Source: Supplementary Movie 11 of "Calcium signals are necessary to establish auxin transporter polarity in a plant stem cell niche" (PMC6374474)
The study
The authors image dissected Arabidopsis inflorescence shoot apical meristems (SAMs), the plant stem cell niche, and use mechanical and chemical treatments to study cytoplasmic calcium, the auxin transporter PIN1 and microtubules.

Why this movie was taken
It belongs to the tests of whether a chemical treatment is reversible. A SAM expressing the calcium sensor R-GECO1 (red, brighter when cytoplasmic calcium rises) was pretreated for 15 min with 5 mM LaCl3, a plasma membrane calcium channel blocker, wounded with a pulled glass pipette, and kept for 3 h on growth medium. It was then put under the confocal microscope, and scanning started immediately after water was added. Single panel. The printed clock runs from 00:04 to 07:24, apparently min:s, about 1 s per frame. The red scale bar has no printed length. No structures, nor the wound site, are labelled in the frames shown.

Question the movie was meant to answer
What does the calcium signal do in the SAM after water is added, where and when?

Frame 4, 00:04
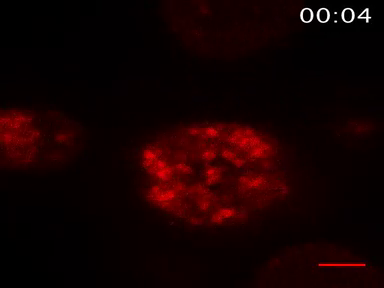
The central dome is the shoot apical meristem, whose small, turgid cells form a tension-bearing epidermis over the stem cell niche; the rounded tissues around it are probably flower primordia or young buds. Plant cells hold cytoplasmic calcium near 100 nM, far below the levels in the cell wall space and vacuole. Opening channels therefore lets calcium rush in within seconds, and pumps and exchangers then clear it. R-GECO1 brightens as it binds that calcium.

Lanthanum blocks plasma membrane calcium channels, so this experiment asks whether a meristem blocked and wounded 3 h ago can signal again. Added water should draw into the cells osmotically, stretching walls and membranes and probably opening mechanosensitive channels; the disturbance of adding it could also contribute.

At 00:04 the meristem is already uneven: single cells and small clusters shine across the dome and its flanks, while neighbours stay dim. The bud on one side is similarly patchy, and the other organs are faint, perhaps because they lie out of focus. This mosaic suggests that cells differ in calcium, although uneven sensor expression could look the same in a single frame. The small dark gaps near the centre could be damaged cells, but the wound cannot be identified here. With no pre-water frame, these bright cells may be at rest or already responding.

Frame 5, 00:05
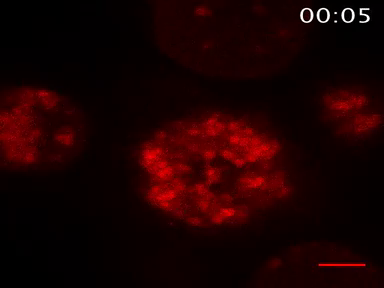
The meristem keeps its calcium mosaic over this second. The same cells and clusters on the dome's flanks stay bright and the central gaps stay dark, so the pattern is not frame-to-frame noise, though it still cannot separate lasting calcium differences from uneven sensor expression.

The organ beside the dome now shows several bright cells where there was only a faint smudge, but this is probably not a calcium wave. All the surrounding organs show a broader outline or more cells at once, and the meristem gains cells along one edge, as expected if the tissue rose or tilted and the optical section cut lower through each dome. This supports the earlier suggestion that those organs were out of focus. The tissue could be settling after water was added, and osmotic swelling may contribute. A simultaneous calcium rise in some newly visible cells cannot be excluded, but no spreading response is evident within the dome.

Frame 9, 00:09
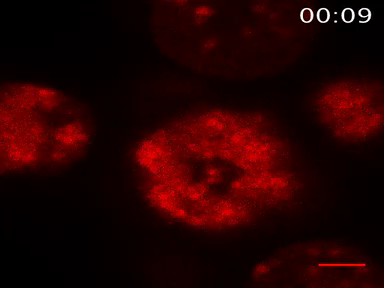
The meristem is probably beginning a broad calcium rise. Over four seconds, many dim cells between the bright clusters brighten on the dome's flanks, so the mosaic fills towards a more even signal. The change is gradual and scattered, with no front travelling from one source. The side organs fill in over the same seconds, and in one a bright patch spreads into adjoining cells while a neighbouring region stays dark. This fits many cells admitting calcium as water swells them and stretches their membranes, more than a signal relayed outward from the wound.

The outlines of the dome and organs also widen slightly, so a deepening optical section still contributes and could explain much of the gain at their edges. It explains less easily the filling between persistent bright clusters.

The dome's centre stays mostly dark around a small signalling spot. Its cells may be damaged or unresponsive, or the section may have passed below the labelled surface cells there.

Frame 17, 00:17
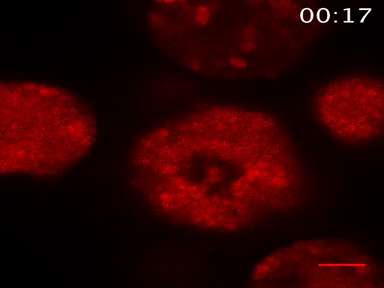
The meristem reaches its first calcium peak at about 00:11, and the rise is now probably shared with the organs, though each keeps its own timing. In the organ on one side of the dome, the dark region fills inward within about four seconds and its mosaic gives way to a nearly even signal. The smaller organ opposite also evens out. A larger, dimmer organ lags: single separate cells light up near its edge, then its background begins to rise. Its outline barely moves, so a shifting optical section explains this poorly, which strengthens the case for real calcium entry. The scattered starts fit cells responding locally to water rather than to a wave from the wound. In cultured rice cells, water dilution also triggers a calcium transient, and LaCl3 inhibits it (PMC3313898), so lanthanum's block here has probably at least partly lifted.

In the dome, the signal spreads more evenly even as its total starts to fall. The brightest flank cluster peaks first, by about 00:08, and then fades, losing its core first, while the opposite flank keeps rising to about 00:16. Those early cells may already be pumping calcium out, though a small focal shift could contribute. The centre stays dark around its small signalling spot, so its cells have not joined in.

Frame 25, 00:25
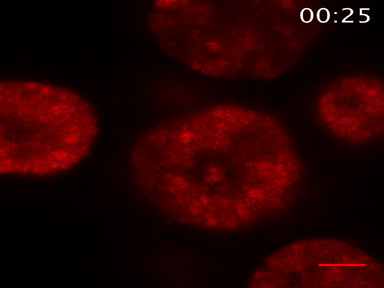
The meristem is clearing calcium after its first peak and returning to a patchy state, its signal falling by about a quarter over these eight seconds. The loss is uneven: one upper flank sector dims early, widening a dark patch that reaches toward the centre, while the bright cluster next to it holds longer before fading. If these are calcium changes, cells are pumping calcium out and closing their channels on their own schedules. Entry has not stopped everywhere, as a single cell on the opposite flank lights up around 00:22 and stays bright, without a wave spreading from it.

The large organ shows the same turnover: its isolated bright cells fade and another appears elsewhere, so these are probably brief calcium transients rather than just high sensor expression.

The two side organs now develop dark centres inside brighter rims. Slightly wider outlines suggest the optical section has deepened, so interior dimming may not be calcium clearance. This also weakens the idea that the dome's dark centre marks damaged cells.

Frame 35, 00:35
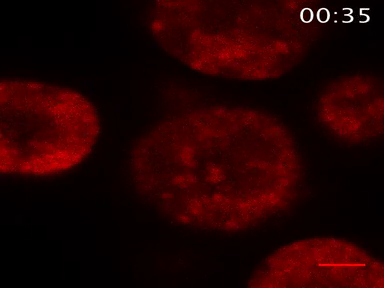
The two larger organs are now out of phase with the meristem, while the two side organs clear calcium alongside it, so each organ is probably running its own calcium response. The dome keeps falling within an almost fixed outline, which favours calcium clearance over a focal shift. Its upper flank loses signal gradually, and the opposite side fades later, after a short streak of cells holds on to about 00:33. The lower flank stays active, the central spot persists, and a small group between centre and flank brightens from about 00:32, so some cells still admit or release calcium. The side organs' centres lose roughly 40% of the signal they had near 00:15.

The large lagging organ is rising. Activity around one bright cell extends to nearby cells by 00:28, then fills a broad patch along the margin facing the dome. Its edge barely moves, supporting a real calcium rise. This qualifies my earlier purely local reading: neighbours may relay a signal over short distances, although staggered responses to shared swelling would look similar. The organ at the opposite edge of the field also brightens, more evenly.

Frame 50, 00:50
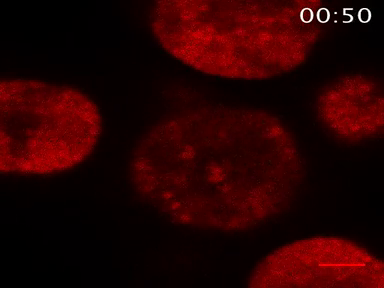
The meristem and its organs have moved further apart in phase: the dome is near a calcium low while every organ around it rises. Because both happen in the same optical section with nearly fixed outlines, sensor bleaching or a general focal shift explains them poorly. In the large organ, the patch facing the dome extends inward and sideways from about 00:40, and the whole visible tissue is strongly raised by 00:50. Islands of dim cells lag behind and drop out of the pattern late, so this is recruitment of uneven cells, by short-range relay or shared swelling, rather than a clean wave.

The dome's upper and lower flanks keep fading, probably as pumps outpace entry. Its central spot and one cell cluster nearby persist, and a few flank cells brighten by 00:50, perhaps seeding another rise.

The side organs' dark centres partly refill without clear outline change, so a deeper section alone probably did not cause that dimming.

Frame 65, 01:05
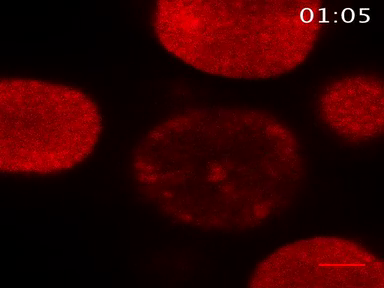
The flower primordia or buds around the meristem are now approaching a near-uniform calcium high, while the dome stays near its low. In the side organ, signal closes in on the dark centre from its surroundings over about 12 seconds, leaving only a faint dip by 01:05. Because its outline stays fixed, this is probably calcium entering late-responding cells, and the earlier dark centre was probably real calcium clearance more than a deeper section. The inward fill would suit cell-to-cell relay, but graded stretch or delayed channel opening could give the same order. In the large organ, the last dim islands join by about 00:57, and a local maximum develops on one side from about 00:55.

The dome's flank cells have not seeded a general rise, as I had suggested they might. The cluster near its centre fades by about 01:00, another brightens on the lower flank, and neither recruits its surroundings. The persistent central spot could reflect sustained calcium or high sensor expression.

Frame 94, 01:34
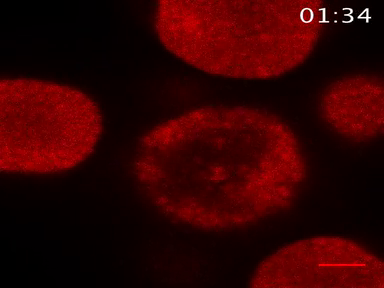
The meristem is starting a second broad calcium rise about a minute after its first, with no new water addition indicated. Its cells therefore seem able to recover and respond again, probably as channels regain excitability while swelling still loads the membranes. The rise builds slowly at first: cells on the upper flank strengthen from about 01:10, and a patch between the central spot and the opposite flank grows from about 01:15. Between 01:24 and 01:34 these areas expand and merge into a broad sector, while separate clusters around the rest of the rim thicken into an uneven ring. Several foci joining fits local starts plus short-range relay better than one wave from a wound. I dismissed the flank cells as seeds too early, since some lie where this rise began.

The dome's outline barely changes, favouring real calcium entry. Its interior stays dark around the spot, through weaker response or section depth. The surrounding organs dim slightly, and the large organ's local maximum softens, so they are probably just past their peak.

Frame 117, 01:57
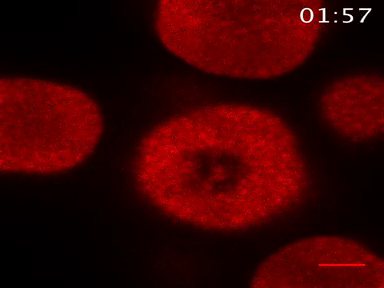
The meristem's second calcium rise has now recruited most of the dome, so the channel activity behind it is no longer confined to scattered foci. The two strongest sectors, on opposite flanks, intensify first, and the upper one pushes a tongue of cells inward by about 01:42. The slower lower and side flanks then fill between 01:45 and 01:53, closing a broad ring that advances toward the centre. A few separate cells light up inside the dark region ahead of this edge, so recruitment probably combines short-range relay with cells reaching threshold on their own.

Because the outline hardly moves, most of the dark interior was late-responding tissue, and section depth now explains it poorly. The small core left around the central spot could be later still, damaged, or below the labelled layer.

The surrounding organs dim gradually, most clearly in the side organ's centre and part of the large organ, consistent with calcium clearance and again out of phase with the dome.

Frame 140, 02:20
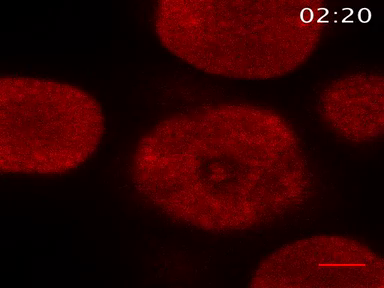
The meristem passes its second calcium peak, at about 01:59, and is clearing calcium again, so its cells can complete a second rise and fall 3 h after lanthanum and wounding. Recruitment narrows the dark core further until about 02:05, while the dome as a whole begins to dim. The fall is uneven and roughly follows the order of the rise: the side flank that led the rise fades first, from about 02:02, and part of the upper flank follows from about 02:09. The opposite flank and the lower flank, among the last to rise, hold on longer, leaving a mosaic by 02:20. Each sector spends a similar time, about 35 to 40 seconds, above half its own rise, so cells probably respond for a set period before pumps and exchangers outpace entry.

The dark ring around the central spot never fills, and the spot stays steady as its surroundings fall. Lateness is therefore a weaker explanation for this core; damage, low sensor expression or section depth remain possible.

The surrounding organs dim slowly without a new rise, so some bleaching may add to the decline, but it cannot explain the dome's faster, patchy loss.

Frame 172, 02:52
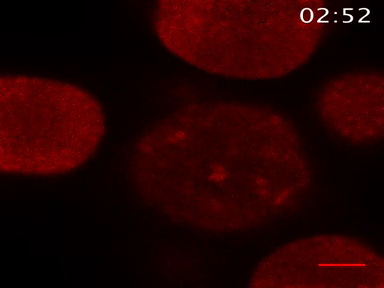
The meristem clears its second calcium rise almost completely and returns to a low at least as deep as the one after the first. Most of the fall comes by about 02:36, first on the upper flank and later on the lower flank, where clusters persist before fading by about 02:47. The outline holds and the neighbouring organs dim only slightly, so this is probably pumps and exchangers outpacing a shrinking calcium entry.

A few cells keep their own timing. An elongated cell on one side flank strengthens from about 02:31 as its surroundings fall, and a small pair on the opposite flank stands out from about 02:41. Neither recruits neighbours, so local calcium entry or release is apparently not enough to start a general rise during this low, perhaps because surrounding cells are refractory.

The central spot persists, but its dark ring nearly merges with the cleared tissue. The ring cells may therefore have stayed near resting calcium, which makes missing sensor less likely there.

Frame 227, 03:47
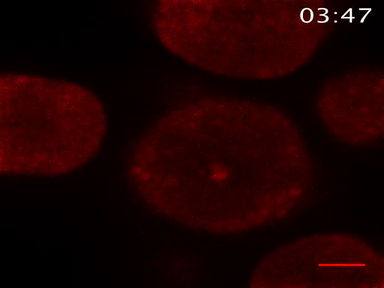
The meristem stays in its second calcium low for most of this interval, longer than its first, so its response to water is probably slowing as swelling levels off or channels adapt. Single cells still fire in turn. The pair on one flank fades by about 03:19 and the elongated cell opposite loses its signal more gradually, while a cell between the centre and the flank lights up by 03:19 and one at the nearby edge by 03:29. The inner cell then fades as the edge cell persists, which fits separate local transients better than a spreading wave.

From about 03:38 the lower and side flanks brighten faintly into a partial rim, possibly the start of a third rise. The dome's outline widens slightly, so a focal shift could contribute.

The surrounding organs keep dimming, and the side organ's centre stays darker than its rim. This slow fall suits calcium clearance, with some bleaching possible. The central spot barely changes through these cycles, making unusually high sensor expression or sustained calcium likelier than repeated transients.

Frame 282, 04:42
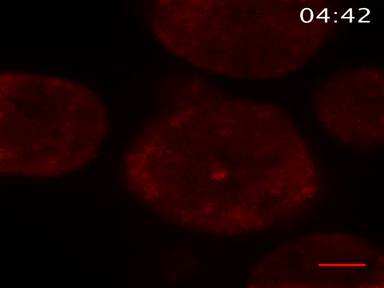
The meristem is building a weak third calcium rise, more slowly than the second and mostly confined to its flanks; the dome's average signal rises by less than a tenth. The partial rim seen at 03:47 was probably its start. On one side flank, a few separate cells light up by 04:05, more join by 04:15, and they form a compact cluster that peaks around 04:33 before spreading along the edge with less intense cells. The opposite flank fires early, fades by 04:24, then returns as a broader patch by 04:42, while the lower flank fills in patches. Repeated local starts that gradually recruit neighbours fit channels regaining excitability at several sites, with no wave from one source.

Faint tissue, perhaps a young primordium, appears beyond the upper flank. Where the dome's margin meets it, a cell lights up from about 03:58, is joined by a neighbour, and fades by about 04:28. The dome's outline widens, so swelling or a deeper section contributes to the edge gain, but it explains the flanks' alternating timing poorly.

The surrounding organs keep dimming. The side organ clears unevenly, interior first, leaving a brighter lower margin and small dark spots, possibly individual low-calcium cells, though a deeper section could also darken its interior.

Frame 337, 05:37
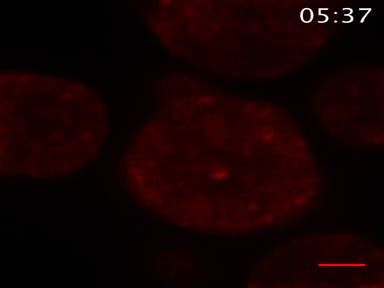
The meristem's third calcium rise peaks weakly and breaks up into single-cell signals without filling the dome, so the response to water is probably losing strength or coordination as swelling levels off and channels adapt. The flank opposite the early cluster is strongest around 04:51 to 05:00, then fades. Activity next appears farther inside the upper flank, as a patch by 05:00 and another beside it by 05:19. Short-range relay or later local starts could explain this sequence. The first patch shrinks to about one cell by 05:28. From about 05:30 a cell at the crease beside the presumed young primordium lights up, close to the margin cells that fired around 04:05, so this stretch can probably signal again after about a minute of quiet. Others are scattered along the lower flank by 05:37.

The surrounding organs dim further, but isolated cells now stand out in the side organ and the large one. Bleaching or falling calcium would lower the background, but the newly bright cells suggest local calcium entry or release continues. The central spot and its dark ring barely change.

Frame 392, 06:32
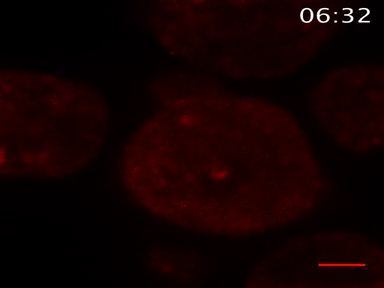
The meristem has settled into sparse, unsynchronised calcium signals from single cells or small clusters, with no fourth general rise yet. The cell at the crease beside the presumed young primordium stays active for about 20 seconds and goes quiet by 06:05. A cluster on the lower flank peaks around then and fades by 06:14, just as a separate cell farther inside the upper flank lights up and holds to 06:32. None recruits its neighbours, so local calcium entry or release probably continues while the shared drive from swelling weakens or most cells stay below threshold. The flanks blur into a weak, even glow, which could be low residual calcium or out-of-focus light.

The side organ shows similar turnover, with different cells lighting up before activity gathers along its lower margin. The large organ keeps dimming, through calcium clearance, bleaching or focus. A small patch of tissue below the dome becomes clearer, suggesting a slightly deeper section, though one cell in it stands out. The central spot persists.

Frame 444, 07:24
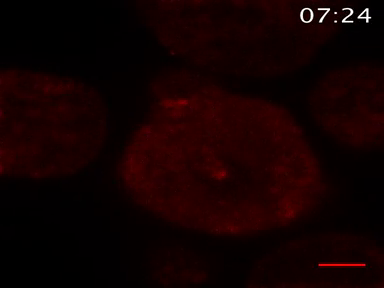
The meristem ends the movie with local calcium activity and no fourth general rise, so its cells can still signal but no longer act together. The active cell inside the upper flank goes quiet by 06:41. The crease beside the presumed young primordium then brightens gradually from about 06:50 and by 07:24 forms a short row of cells lying along it. This row lies a few cells along the crease from the cell active around 05:45, which stays quiet, so different cells of the same boundary are taking turns. In other meristems, cortical microtubules and PIN1 are most clearly aligned in such boundary cells, which is thought to reflect local mechanical stress (PMC2957402). Directional tension might favour channel opening here too, though that is a guess. A separate cluster on the lower side flank stands out by 07:24, too far away for simple relay.

The side organ's activity shifts from its lower to its upper margin, while the central spot persists.

Two broad rises and a weaker third fit substantial recovery from lanthanum's block, with the drive fading as swelling levels off. Without untreated or still-blocked meristems here, this movie alone cannot show how complete that recovery is.

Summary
Meristem cells keep cytoplasmic calcium low with pumps and exchangers, so opening channels lets it rise within seconds. After water was added, the dome began as a mosaic of active cells (00:04), and a broad rise peaked at about 00:11. It then cleared patchily to a low around 00:50 to 01:05. A second rise began at several foci from about 01:10, formed an inward-closing ring, peaked at about 01:59 and cleared by about 02:47, with the flank that led the rise clearing first. A third, much weaker rise built from about 03:38, stayed mostly on the flanks and broke up after 05:00 into local signals that continued to 07:24. The two side organs rose twice, near 00:15 and again near 01:05, with a dip between. The two larger organs rose once, peaking around 01:00. All then dimmed slowly.

Water probably swells the cells and opens mechanosensitive channels, while calcium clearance and temporary refractoriness separate the rises. In cultured rice cells a water-induced calcium transient is inhibited by LaCl3 (PMC3313898), and Arabidopsis MCA2 opens under membrane tension (PMC8526687). The fading could reflect settling turgor or channel adaptation. Early tissue movement and a gradual focal shift limit comparisons of signal strength. Bleaching probably adds little: the organs lose at least three quarters of their signal after 01:05, while the dome's low level falls only slightly after 03:20 under the same scanning.

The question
This movie answers the question partly. Calcium signal rises and falls repeatedly in the dome, with broad rises around 00:11 and 01:59 and a weak, partial one around 04:33 to 05:00, before sparse local activity remains. The second starts at several flank sites and moves inward, shown by 01:34 and 01:57, and no wave from a single source is visible. The neighbouring organs follow their own courses. The meristem can therefore signal 3 h after lanthanum and wounding, consistent with a reversible block. Other movies of the study help. A meristem bathed in LaCl3 (Supplementary Movie 5) shows no oscillation for half an hour, and an untreated one (Supplementary Movie 1) oscillates only about every 23 min, so rises under two minutes apart are not that resting rhythm. A meristem recovering from BAPTA (Supplementary Movie 12) also shows a strong early rise, a weaker second and then a decline. This movie still cannot show that water caused the rises, or how complete recovery is, because it has no pre-water frames or matched control, and the wound is unmarked.

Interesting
The dome rises repeatedly, with its second and third peaks further apart than its first and second, while neighbouring organs follow different courses. During the second rise every sector stays above half its rise for about 35 to 40 seconds, whenever it starts. Each organ may have its own excitability or mechanical load. I am fairly confident of the timing differences, but not their cause. Imaging whole volumes with a ratiometric calcium sensor, in water and in isotonic solution, would test it.

A central spot persists through every rise, inside a ring that responds weakly. It could be sustained calcium in damaged cells, perhaps at the wound, or high sensor expression. Cells beside a fresh pipette wound stay bright after the wave has passed (Supplementary Movies 7 and 9), and the wounded, BAPTA-treated dome keeps a bright rim around dark gaps, which fits a wound but does not prove it. A calcium-insensitive reference marker, a viability dye and a mapped wound would separate these.

Cells at the crease beside the presumed young primordium signal around 04:05, nearby again around 05:30 to 06:00, and a few cells further along from about 06:50 to the end. Directional tension at this boundary might favour channel opening. This is tentative, since three events could be chance and focus changed. Repeated movies with boundary markers, plus local indentation or ablation to change tension, would test it.

